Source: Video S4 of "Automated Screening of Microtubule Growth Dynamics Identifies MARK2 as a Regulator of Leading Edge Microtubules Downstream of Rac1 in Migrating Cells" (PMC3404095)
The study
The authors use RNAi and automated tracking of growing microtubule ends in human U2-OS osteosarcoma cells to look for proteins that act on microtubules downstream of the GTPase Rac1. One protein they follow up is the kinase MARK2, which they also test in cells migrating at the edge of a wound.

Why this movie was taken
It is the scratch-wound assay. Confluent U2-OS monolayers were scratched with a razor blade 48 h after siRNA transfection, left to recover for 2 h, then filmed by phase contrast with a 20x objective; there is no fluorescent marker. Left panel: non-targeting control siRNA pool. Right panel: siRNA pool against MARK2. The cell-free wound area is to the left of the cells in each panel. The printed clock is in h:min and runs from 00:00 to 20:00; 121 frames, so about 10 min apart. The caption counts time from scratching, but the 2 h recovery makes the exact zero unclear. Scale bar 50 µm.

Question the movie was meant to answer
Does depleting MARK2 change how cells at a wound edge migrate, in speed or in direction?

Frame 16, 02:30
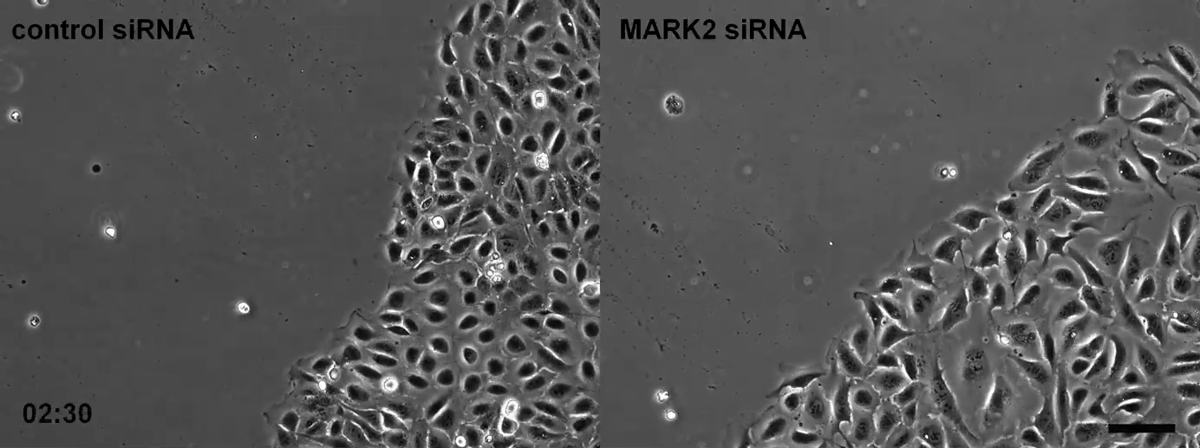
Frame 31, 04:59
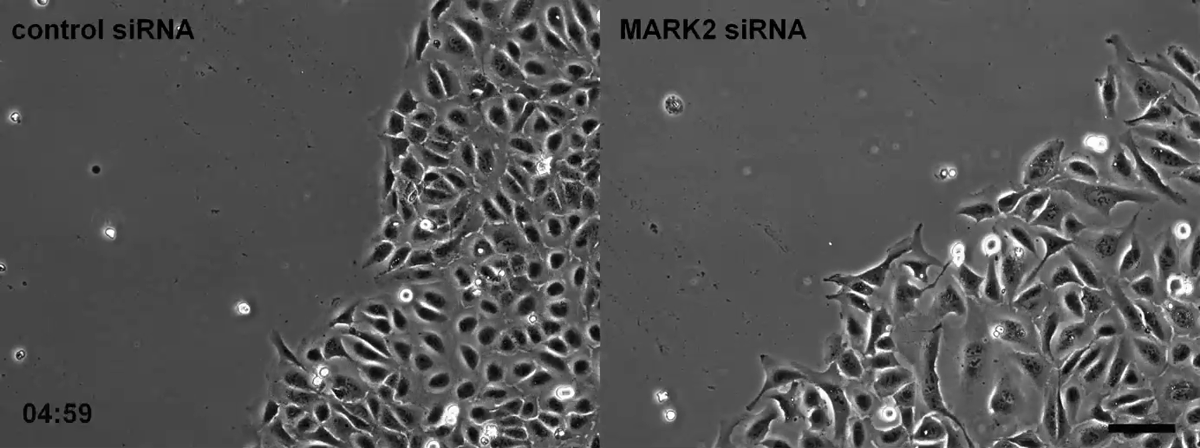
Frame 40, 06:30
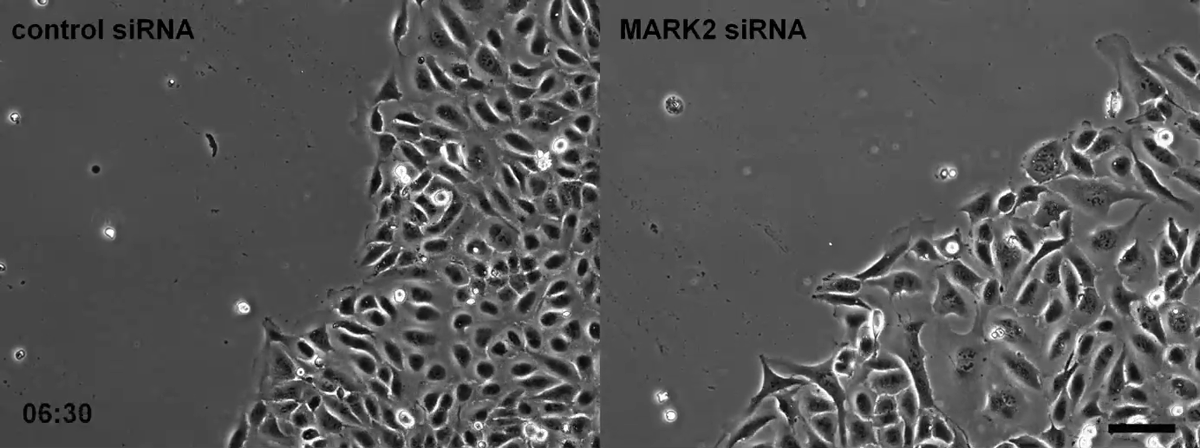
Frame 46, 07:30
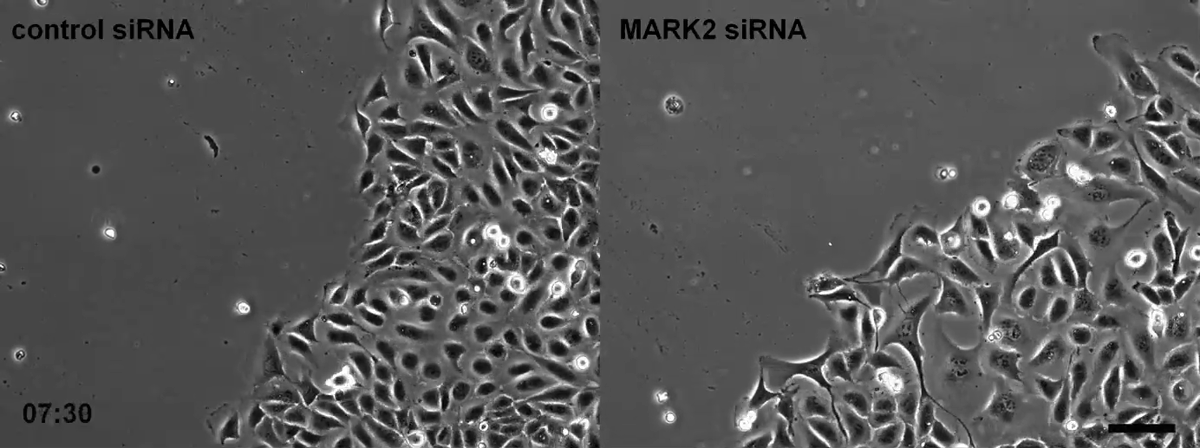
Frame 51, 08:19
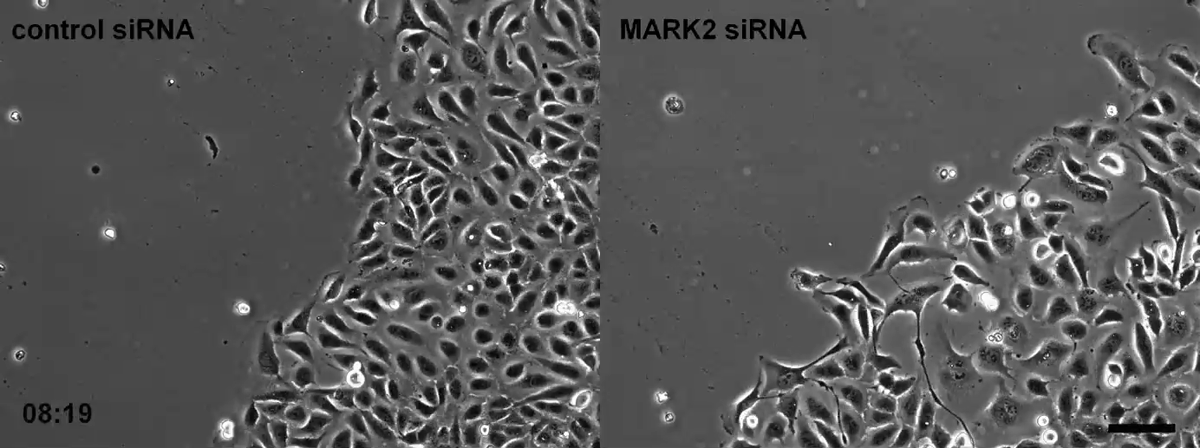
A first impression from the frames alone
The depleted sheet's deficit builds mainly in a middle window (about 02:30-11:50) and is not constant. Summing the interval gains in my notes, both fronts start equal (about 13 µm by 02:30). The control front then gains about 65-70 µm by 11:49 against roughly 28 µm after depletion. From 11:49 to 20:00 the gains are closer, and over 15:49-16:49 they are almost equal. About two thirds of the final gap therefore comes from the middle window. A constant loss of motility would give a steady gap. This timing suggests that depletion spoils the build-up of coordinated front polarity, while control migration later slows by itself, perhaps through mitosis or relaxed crowding. The sums are approximate and come from one field per condition.

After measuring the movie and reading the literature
Loss of MARK2 stalls wound closure after lag
In the one pair of fields filmed, cell sheets with and without the kinase MARK2 advance by similar amounts for about three hours; then the control cells line up and speed up while the depleted cells stay poorly aligned, and the difference shrinks late mainly because the control sheet slows down.

Replicate fields, rescue and a polarity marker over time are not available, so everything here describes one control and one depleted field; cause and mechanism are untested.

When a sheet is scratched, cells spread into the gap and then move into it together. The first reader proposed that MARK2 loss costs the sheet most in a middle window because front polarity fails to build up.

The timing is in the pixels. Each front gains about 11.5 µm by 02:30, with wide variation along each. The gap opens after about 03:20, when the depleted front nearly stalls: 7 of 8 blocks gain under 8 µm in the next 3.3 h, against over 13 µm in 8 of 8 control blocks. The window 02:30-11:50 supplies 64-71% of the final gap. By edge position alone, the middle is not firmly faster than the late window, and late depleted edges are unreliable.

Cell flow behind the edge is cleaner. Velocity toward the wound is 3.1 versus 2.1 µm/h early, 5.7 versus 1.8 in the middle and 4.5 versus 2.0 late. In the middle, 8 of 8 depleted blocks lie below the lowest control block in velocity and alignment. Alignment rises from early to middle in 8 of 8 control but 3 of 8 depleted blocks; velocity falls late in 7 of 8 and 2 of 8. So the gap narrows because control slows, not because depleted cells recover.

Local density was the main confound: the depleted field is one third sparser. Where densities overlap, 4 of 4 depleted blocks still move at 0.9-2.0 µm/h against 3.7-8.4 in 5 of 5 control blocks. Whole-sheet history and toxicity remain possible, and a rounding burst overlaps the slow period, though it follows the stall.

Several results go against a phase-specific polarity build-up. Alignment is lower from the first hour. Depleted cells improve briefly, then fall back. Rear rows rise slightly in 6 of 8 depleted blocks. Early edges outrun cells in control too. The velocity ratio is not firmly different between middle and late, and constant motility loss predicts a steady ratio, not a steady gap. In U2OS, PAK4 loss impairs centrosome polarity without slowing the sheet.

The paper reports slower, less persistent migration and reduced centrosome polarity as averages and 5 h tracks, with no time course; Figs 7 and S1 add none. An informative window at 5-12 h and delayed directionality waves are known. What remains new is the time course of a reported defect in one pair of fields.

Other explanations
1. Constant proportional loss of directed motility plus equal early spreading (about 35%, overlaps with the main view). For: after 2.5 h the ratio is 0.38, 0.33, 0.27, 0.39, 0.46, 0.53 with overlapping intervals. Against: control and depleted blocks change in opposite proportions between windows. Not excluded.

2. Lower density in the depleted field (about 15-20%). For: 21.1 vs 31.5 cells per 10^4 µm2 at the start, 19.2 vs 31.5 in the front 100 µm. Test run: where block densities overlap in the middle window (20-25), 5 of 5 control blocks move at 3.7-8.4 µm/h and 4 of 4 depleted blocks at 0.9-2.0; within each panel denser blocks are slower (r = -0.52, -0.41, n = 8). So present local density does not explain it; whole-sheet density, history and toxicity are not matched.

3. Other field differences, such as well, wound shape, very large flat cells or off-target siRNA. Untestable with one field; not excluded.

4. Rounding burst (mitosis or death) stalls the depleted front (about 10-15% as main cause). For: rounded cells rise from 2-2.5 at 1-4 h to 4.3-4.7 at 4-6 h and 10.5 per frame at 7-8 h, overlapping the slow period. Against: the stall starts at about 3.3 h, before the rise; flow stays low at 10-12 h when counts are 2.5-3. Mitosis and death were not separated.

5. Control slowing late by mitosis or relaxed crowding: undecided. Control rounded counts rise from about 3 to 7; density is nearly flat (27-29 from 5 h on), which does not support a crowding change.

6. Artefact. Drift is a few pixels, mostly early; three thresholds and four axis angles keep the contrast. Excluded early and middle; late edge steps in the depleted field are artefacts of the bay.

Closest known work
NEAREST: PMC3404095 (source, opened): same cells; slower, less directional migration after MARK2 loss. What is left as new is only the time course of that defect in one pair of fields.

PMC7991799 (passages opened): frequent sampling of scratch assays including U2OS; initial hours are heterogeneous and set aside, 5-12 h after scratching is the window with linear closure where effects are best measured, and later some lines slow and pioneer cells leave. Same: an early period, then an informative middle window. Differs: microtubule drugs, not MARK2; no front alignment in the passages read. Against easy transfer: its U2OS speed is 27 µm/h, several times that of the control here.

PMC4109844 (passages opened): speed and directionality spread backward from a wound edge and later decline. Same: delayed recruitment of rear rows, later loss of directionality. Differs: other cells, HGF, no MARK2.

PMC5990758 (passages opened): density and proliferation slow sheets over hours.

PMC4466050 (passages opened): in U2OS, PAK4 depletion spoils centrosome polarity without slowing collective migration, which speaks against taking polarity loss as sufficient for slow closure.

PMC6597755 (title and abstract opening only): MARK2 in retraction fibres and spindle centring.

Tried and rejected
A rounded-cell count with a low threshold fired on phase halos and was replaced by a stricter one. Largest-component area was unreliable late in the depleted field, so envelope and opened masks and cell flow were added. A fixed-bin flow bootstrap lost bins late in control (NaN) and was redone with bins reset at each time; because blocks are reset, they are positions along the front, not followed cells. Debris tracking was unreliable for weak specks; only well matched ones were used for drift. Equal gains at 15:49-16:49 rejected as unmeasurable from the edge. A constant ratio was tested and not firmly rejected. Local density as the cause was tested and not supported.

